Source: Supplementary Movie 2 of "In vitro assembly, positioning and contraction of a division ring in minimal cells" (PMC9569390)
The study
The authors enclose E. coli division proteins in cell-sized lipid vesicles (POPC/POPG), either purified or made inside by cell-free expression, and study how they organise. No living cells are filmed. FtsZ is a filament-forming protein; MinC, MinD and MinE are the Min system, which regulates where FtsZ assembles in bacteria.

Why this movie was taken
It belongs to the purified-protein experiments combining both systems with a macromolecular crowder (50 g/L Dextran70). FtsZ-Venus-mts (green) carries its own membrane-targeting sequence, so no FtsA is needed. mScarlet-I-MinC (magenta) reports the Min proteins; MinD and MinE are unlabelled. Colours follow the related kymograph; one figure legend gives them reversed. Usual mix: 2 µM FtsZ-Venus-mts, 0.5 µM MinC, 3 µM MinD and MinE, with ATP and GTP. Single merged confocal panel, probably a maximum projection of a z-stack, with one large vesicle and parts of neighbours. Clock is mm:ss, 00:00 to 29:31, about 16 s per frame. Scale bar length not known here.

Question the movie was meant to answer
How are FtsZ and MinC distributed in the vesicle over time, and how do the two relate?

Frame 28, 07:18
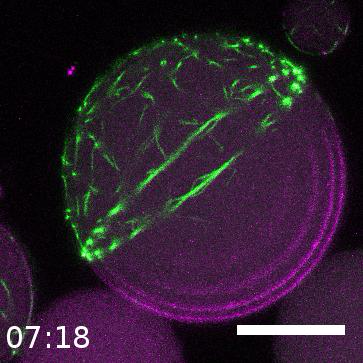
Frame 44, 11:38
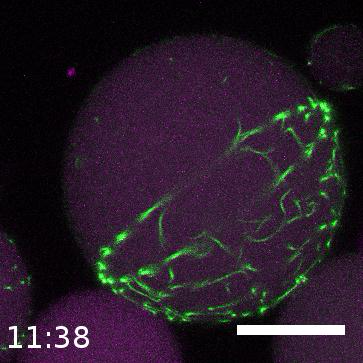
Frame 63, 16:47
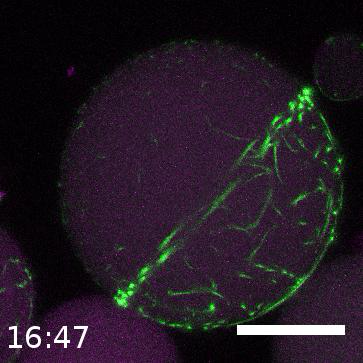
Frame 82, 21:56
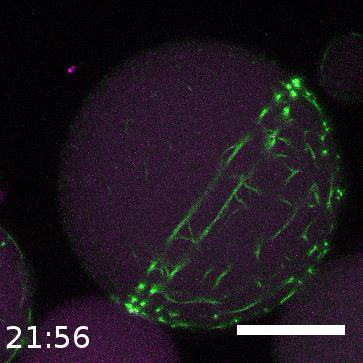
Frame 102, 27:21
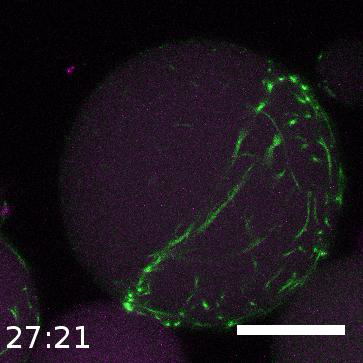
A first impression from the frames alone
The cap carrying FtsZ flattens and forms blunt corners at the band, switching sides each half-cycle. In frames 16, 28, 41, 60, 85 and 106 the cap filled with filaments looks flatter near the band, while the bare cap is round; the sides exchange when FtsZ does. In frame 85 a long straight FtsZ strand runs along the flattened rim into the corner. Inference: short membrane-bound filaments may stiffen or pull the cap, giving a reversible shape change without constriction. Min binding alone can deform vesicles, so the cause is open. The corners might also hold the bundles in place.

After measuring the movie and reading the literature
FtsZ-filled vesicle cap shows no clear flattening
In one vesicle the half that fills with FtsZ filaments looks flatter and cornered, but its traced outline stays close to a circle (within about 1-2%), and the look probably comes from an off-centre band with bright ends rather than from a change of shape.

First, the limits. This is one vesicle, and its membrane is not dyed, so the outline can be followed only through FtsZ or MinC. A decisive single-plane dye test cannot be run, and one of three band ends came out against my reading.

Membrane-bound filaments could in principle flatten a soft vesicle. In frames 16, 28, 41, 60, 85 and 106 the filament-filled cap does look blunt where it meets the band.

The traced outline does not bear this out. With the circle's radius fixed, none of the six named frames is flattened by more than 1.5 px at either end. Across all frames with FtsZ on the upper-left cap, 2 of 32 are flattened at both ends, against 0 of 34 when Min coats that cap. The test can see the effect: adding a 3.2 px flattening to the same 32 frames makes 25 of them positive, and even 1.6 px is recovered on average. A truly straight 35° segment would be 6.5 px deep. Circles fitted freely to the cap have similar radii with FtsZ (140.0±0.7 or 139.4±0.5 px) and with Min (140.2±0.3 px).

Some results point the other way. At the cap's left end the rim lies about 1 px further in with FtsZ than with Min (p=0.003), though at the right end there is no difference (p=0.99). On the lower-right cap, testable at one end, FtsZ and Min give the same dip after joint refitting (-1.7 and -1.5 px, p=0.77), but an earlier test without refitting separated them (-2.0 and -0.35 px). Frame 85 fits a smaller circle, R=136, when the radius is free. Successive frames are not independent. A change of about 1% therefore remains possible.

Why does it look flat? The band lies toward the FtsZ-filled side in 32 of 32 frames without membrane Min, making that cap less than half a circle, and the edge bulges at the band's bright ends in both phases. That these create the impression is inferred, not tested.

The paper calls these vesicles spherical and reports marked deformation only with FtsA. Figs 1 and 2 and Supplementary Fig. 3 show round outlines. Movie 4 shows at most a 0.4% difference and has no band; Movies 1 and 8 were not measurable for this. Elsewhere, FtsZ-mts did not clearly deform tensed vesicles but deformed deflated ones, and Min oscillations deform membranes reversibly. Nothing new is established here.

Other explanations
1. Real alternating flattening of about 1-1.5 px, 1% of radius (about 12%). For: UL left end FtsZ vs Min p=0.003; LR -2.01 vs -0.35 px. Against: right end p=0.99, LR after joint refitting p=0.77; FtsZ peaks are sparse and can be picked from filaments inside the rim, and the UL left end and LR end lie near neighbours (inferred causes, not separated).
2. Static or contact dent at the LR end near the small vesicle (about 5%, may coexist). For: present with FtsZ (-1.70) and with Min (-1.51), and the lumen edge dips in both phases. Against: contact not resolved.
3. Motion during the z-stack distorting the max projection (about 3%, may coexist). For: 10-15 slices per stack; fitted centre swings with Min phase, sd 4.15 px, r=0.94. Against: bright Min rims bias edges; the phase-related centre shift in quiet frames is only about 1 px, though those frames fall between Min peaks.
4. Min-driven shape change. Against: the Min-coated UL cap fits a circle, R=140.24±0.31.

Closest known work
Nearest: PMC7986748 (opened, passages): reversible membrane deformation in step with MinDE oscillations; same reversible idea, but the driver is Min, in tubes and flat or deflated vesicles. PMC8175707 (opened, passages): FtsZ-YFP-mts gives no clear deformation of tensed vesicles but deforms deflated ones; fits the near-round outline here, without oscillation. PMC7756778 (opened, passages): FtsZ-mts eases deformation of trapped, low-tension vesicles. PMC9569390 (source, opened): lasting ring constriction with FtsA. PMC6345803 (abstract opening only): septins flatten smaller vesicles. Left as new: nothing established.

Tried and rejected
Lumen-edge tracing: threshold edges shift with bright Min rims, so rim peaks were used. Free-radius fits absorb part of an added flattening, so the radius was fixed. LR without refitting was replaced by a joint fit; both are reported. Offsets between Min and FtsZ circles and Min ring centres too variable to use. Centre swing unresolved. Debris reference: positions unstable, then undefined. Segmentation of Movies 1 and 8 too crude for cap shape.

